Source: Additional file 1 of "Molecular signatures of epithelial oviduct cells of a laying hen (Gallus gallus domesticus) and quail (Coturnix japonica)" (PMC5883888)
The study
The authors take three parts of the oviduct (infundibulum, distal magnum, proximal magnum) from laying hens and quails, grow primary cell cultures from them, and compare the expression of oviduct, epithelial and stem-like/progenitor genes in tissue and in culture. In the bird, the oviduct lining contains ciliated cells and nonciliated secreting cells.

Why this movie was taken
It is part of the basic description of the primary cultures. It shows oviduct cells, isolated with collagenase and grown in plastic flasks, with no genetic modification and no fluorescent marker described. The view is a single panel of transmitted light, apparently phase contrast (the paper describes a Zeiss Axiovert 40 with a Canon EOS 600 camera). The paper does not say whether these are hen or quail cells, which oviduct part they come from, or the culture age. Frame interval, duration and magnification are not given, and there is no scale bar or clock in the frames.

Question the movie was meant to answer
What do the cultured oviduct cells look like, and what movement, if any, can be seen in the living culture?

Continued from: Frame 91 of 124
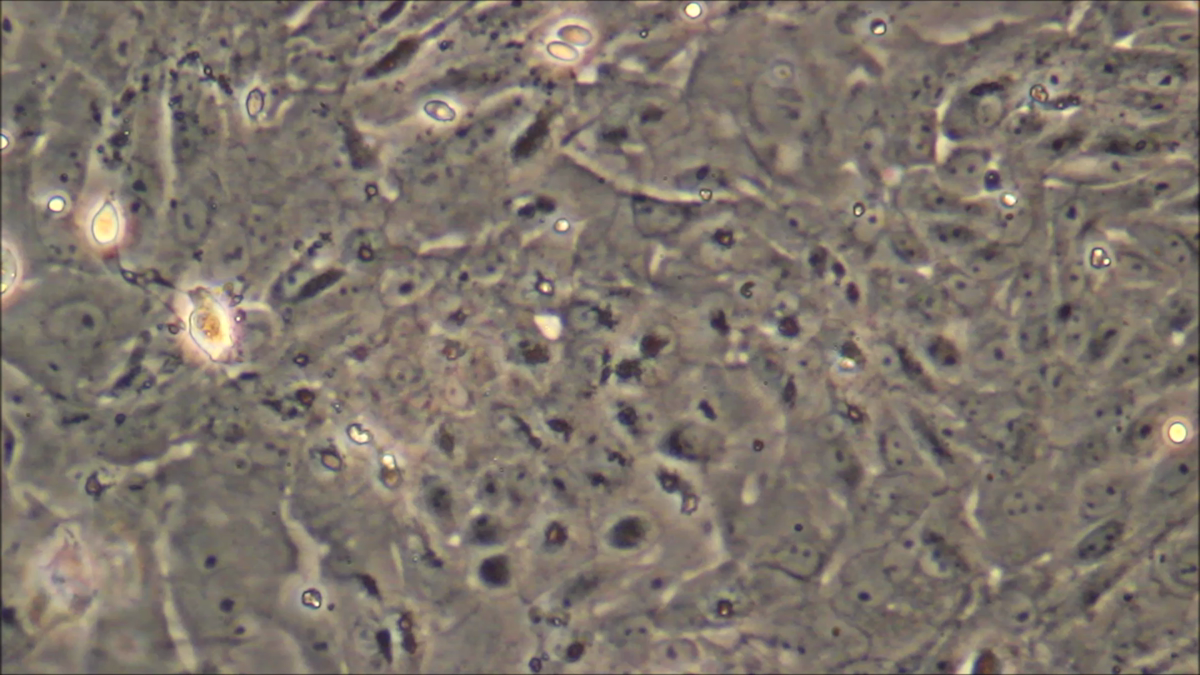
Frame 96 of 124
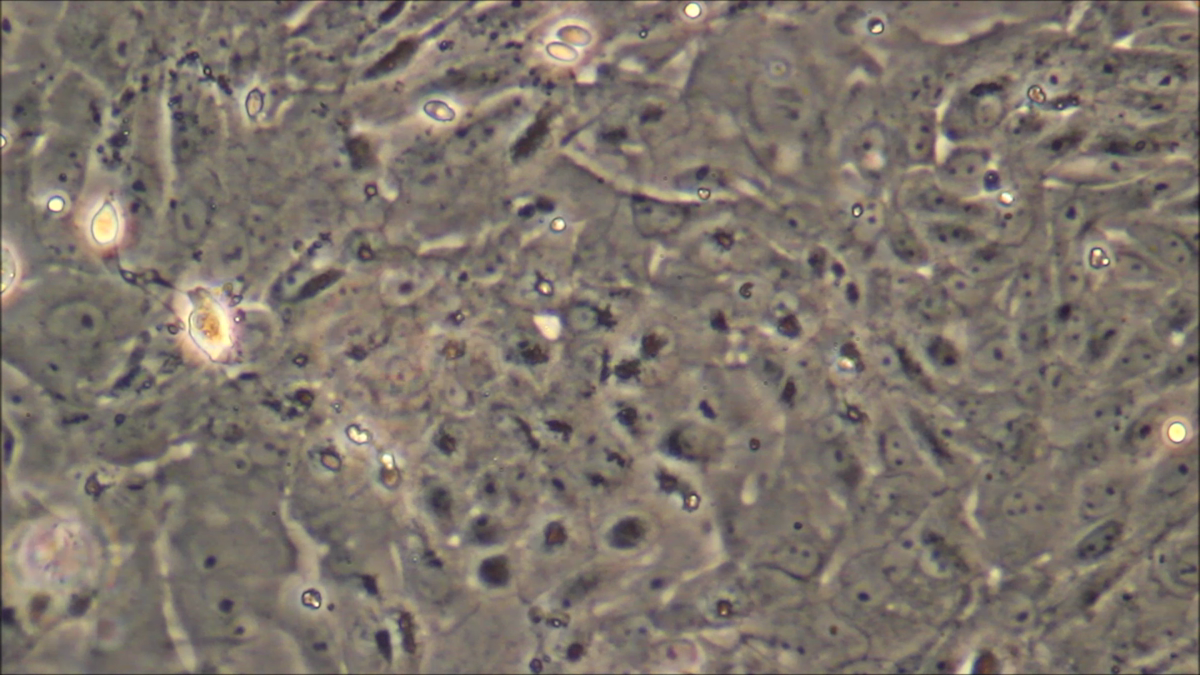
The crowded cells keep up their ciliary beat as the shadow of a floating body crosses them. The tuft that seemed to lose its bright spot shows it again in place, because the spot returns with each swing of the cilia; it does not need a particle tilting on a tether. Tufts lying in the shadow look paler and warmer in tint but still alternate, so their activity is unaffected.

Floating bodies continue in their common direction. Another faint, ringed body is seen below the crowded patch, and a smaller one trails the body above the broad, thin cells, so loose cells or debris are spread through the medium. The body above the broad cells looks rounder as the dark clump emerges from beneath it and stays behind, which shows that the clump belongs to the sheet or is stuck to it.

Other small refractile bodies creep slightly with the drift. Cell borders, nuclei and the large refractile cells hold.

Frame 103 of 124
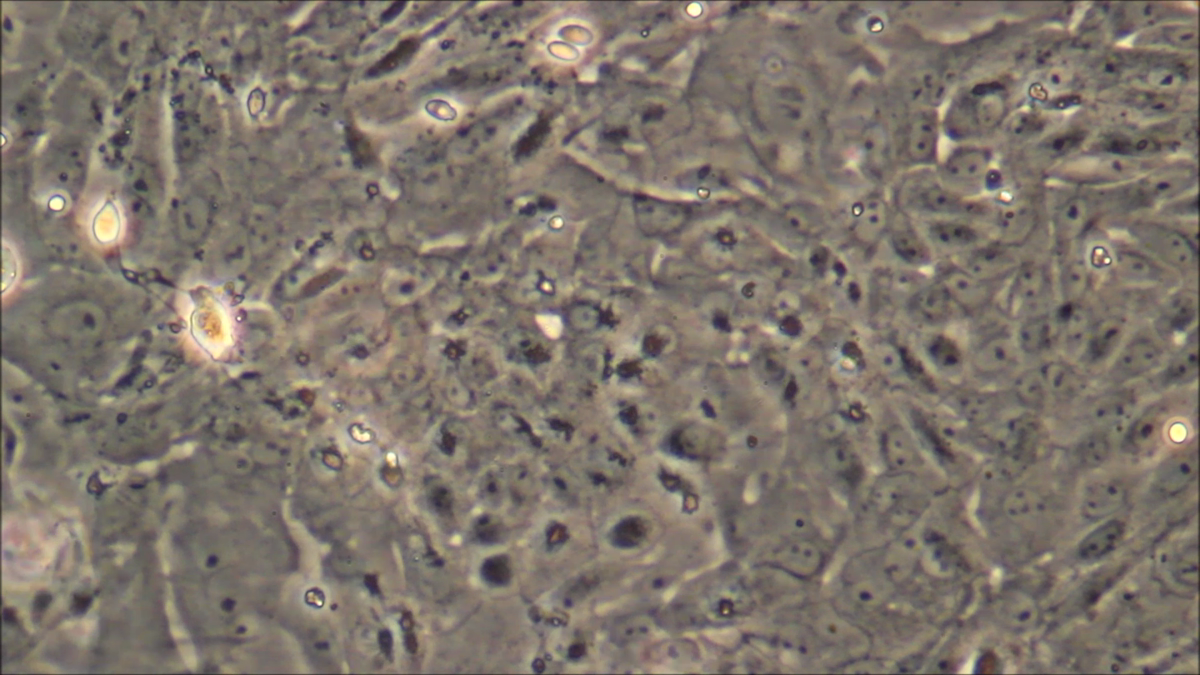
Ciliated and nonciliated cells now lie under the same passing shadow and respond differently. The dark, elongated cell beside the large refractile one turns paler and warmer in tint without any rhythmic flicker or change of shape, whereas the tufts on the crowded cells keep alternating rapidly. Meanwhile, a tuft that the shadow has passed regains its dark tone. The slow tint is therefore an overhead optical effect, and only the fast rhythm reports ciliary activity.

The body above the broad, thin cells approaches the edge of the view, its apparent internal pattern changing as it crosses structures in the sheet; turning of the body itself is possible. The bodies beyond and below the crowded patch travel the same way. A dulling seen at the margin of the crowded patch cannot, from one image, be separated from a phase of the local beat.

The sheet's slight common shift is field movement, not migration. The refractile cells stay attached, and borders and nuclei hold.

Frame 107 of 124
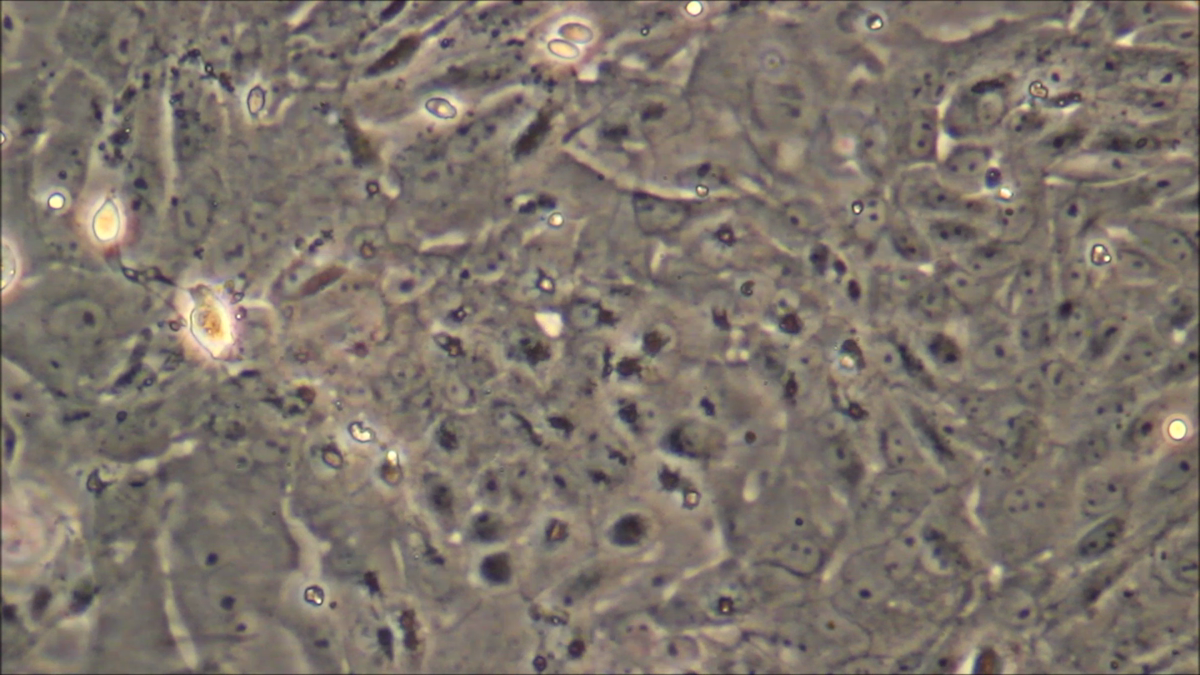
The ciliary tufts in the crowded patch keep beating: dark clumps brighten at their centres and darken again in place, as a bundle of cilia would when it swings toward and away from the line of sight. The brightening beside a dark neighbour at the patch margin could be the same motion or a particle rocked by it. Debris tilting by chance would not repeat so regularly on so many cells.

The medium still drifts above. The body over the broad, thin cells reaches the edge of the view, while those beyond and below the crowded patch move on in roughly the same direction. The shared direction across separate regions favours bulk flow over transport by the ciliated patch.

The floating body's shadow now lies more fully over the elongated cell beside the large refractile one, which looks warmer in tint but keeps its shape and place. A small displacement shared by the whole sheet is field movement. Nuclei, borders and refractile cells hold.

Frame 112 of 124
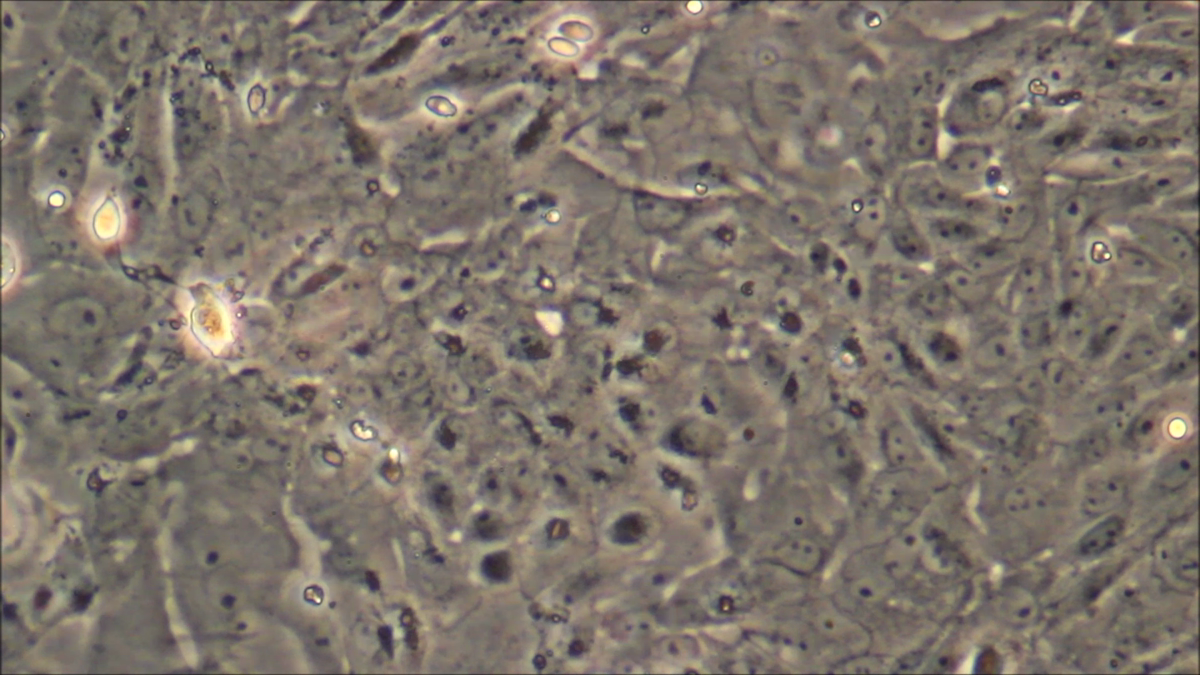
The cilia continue to beat while the loose bodies move off. A bright centre that disappears beside a dark neighbour on the crowded cells is again a phase of the beat, which brings such centres back within a few images. The activity has neither spread to the broad, thin cells nor faded from the patch, so it marks a fixed group of differentiated ciliated cells.

The ringed body above the broad, thin cells is now partly out of view, and the one beyond the crowded patch continues in roughly the same direction over the large cell there. Slow bulk flow remains the simplest explanation for their motion.

The elongated cell beside the large refractile one and a small clump below it begin to regain their dark tone as the faint shadow shifts. Reversible tints at fixed positions fit overhead optics better than pigment or granule change. The large refractile cells stay attached and undivided, and nuclei and borders hold.

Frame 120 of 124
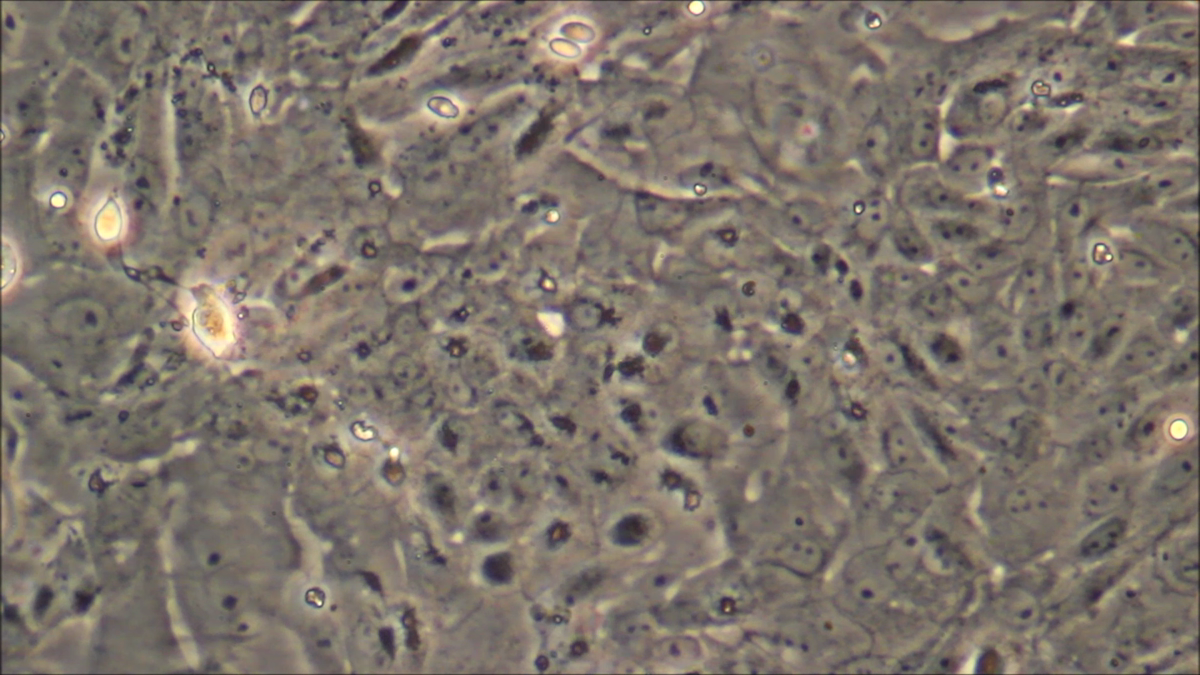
The ciliated cells beat without pause as the last of the large floating bodies over the broad cells leaves the view. Tufts in the crowded patch switch between dark and bright-centred forms on successive images, at the same sites that have been active throughout. They look able to move fluid, but no particle is carried steadily along the patch in one cilia-driven direction; on plastic, cells whose beats are not aligned with each other may mostly stir.

The body beyond the crowded patch moves on over the large cell there, its pale blotches giving way to a small central spot, and the cell beneath keeps its outline. It may be turning, or passing over different structures. The flow is slower than when it began.

The elongated cell beside the large refractile one recovers more of its dark tone but not all of it; its unchanged shape still favours an overhead optical effect. Nuclei and borders hold, and the refractile cells neither divide nor detach.

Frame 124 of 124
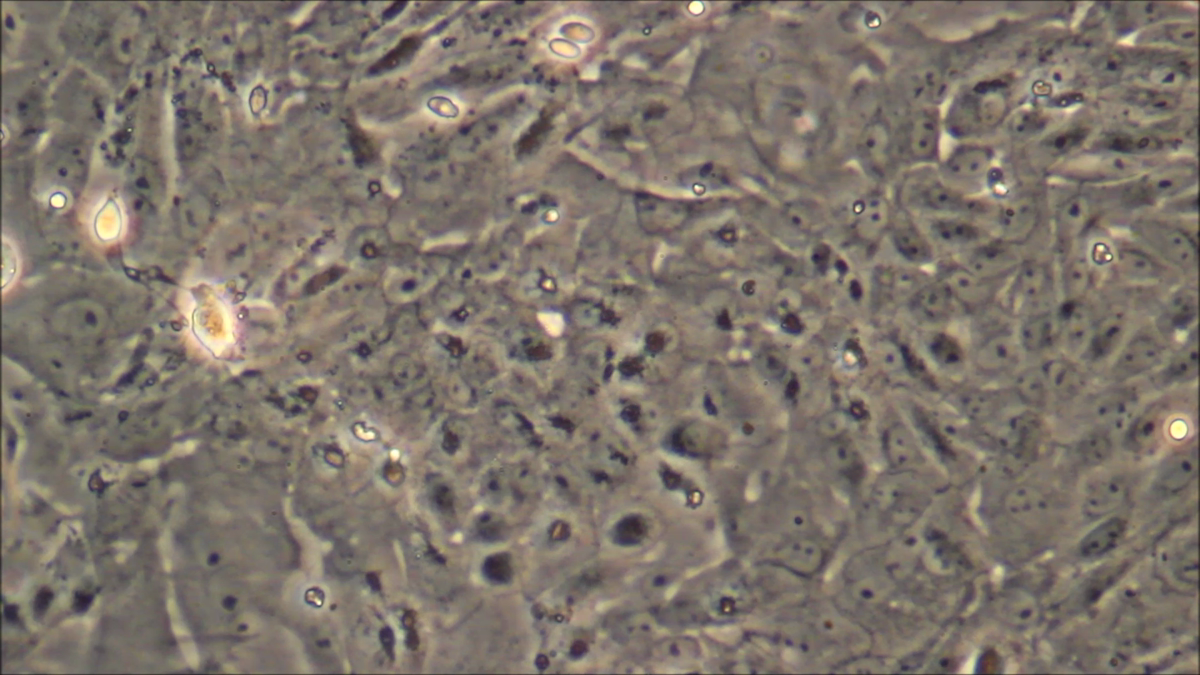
The culture ends with its ciliated cells still beating. A tuft beside the large cell at the lower edge of the crowded patch shows its bright centre, and another loses, regains and loses its own within these few images. This rapid, repeated reversal without travel is the ciliary beat, seen at about thirty sites from the beginning to the end of the movie. Loose debris jostled by heat would move irregularly and would not be confined to the crowded cells.

The medium above moves slowly. The floating body over the large cell beyond the crowded patch shifts only slightly and its central spot grows paler, while the cell beneath keeps its outline. The elongated cell beside the large refractile one is only partly back to its dark tone and unchanged in shape, so its full recovery is never seen.

No cell migrates, divides or detaches. The movie therefore shows a well-spread, epithelial-like culture that keeps active ciliated cells. It does not show secretion.

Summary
In the oviduct, secretory cells make the egg's coatings, and ciliated cells move fluid along the surface. On plastic (frame 1), the freed cells have formed a nearly confluent, flattened, closely apposed sheet with pale nuclei and dark nucleoli. Small, crowded cells sit beside broad, thin ones, and elongated cells run along the edge. From frame 1 to 124 no cell divides, migrates or detaches.

The main event is ciliary beating. About thirty dark, ragged tufts on the crowded cells alternate between dark and bright-centred forms every two to four recorded images (compare frames 4 to 7), from the first frame to the last. Nuclei, broad cells and refractile cells do not flicker this way.

A second movement is passive. Floating, out-of-focus bodies hang almost still at first, hop together near frames 35, 47, 52 and 56, then drift in one direction from frame 61, gradually slowing. Their sudden, shared start points to movement of the flask and bulk flow. Their shadows tint the cells beneath (frames 87 to 107).

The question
The movie answers the question well. Frame 1 shows what the cells look like: a spread, epithelial-like but mixed sheet, although phase contrast does not prove epithelial identity. The living culture moves by rhythmic beating of ciliary tufts, confined to the crowded patch and visible only between neighbouring frames; frames far apart make it look like random changes. In chicken oviduct cultures elsewhere, ciliated cobblestone cells were seen early and declined from the second passage (PMC8255889), so this may be an early culture. Single cilia are not resolved, and secretion is not shown. Every sixth frame repeats the one before, as when 25 images per second are converted to 30. If the movie plays in real time, it lasts about 4 seconds and the apparent beat is about 6 to 12 per second, but faster beats could be disguised by the slow sampling. Mammalian oviduct cilia are reported to beat below 25 per second (PMC4538602).

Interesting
First, the tufts keep different tempos, so the cells do not beat as one synchronized field. I am confident of the difference, but not of the true rates. Imaging above 100 frames per second would give them, and staining for acetylated tubulin and basal bodies would show whether the cells are aligned.

Second, small particles near the crowded cells creep before frame 61, in differing directions, while bodies higher in the medium hardly move. Local stirring by cilia is probable; a few distant particles creep too, so convection may contribute. Beads in a sealed chamber, with and without a dynein inhibitor, would separate them.

Third, smooth, oval refractile bodies, including a touching pair, persist unchanged from frame 1 to 124. They might be nucleated avian red blood cells carried over from the tissue, or rounded dying cells; a recently divided pair is also possible. My confidence is low. A DNA stain, haemoglobin staining and longer imaging would tell.

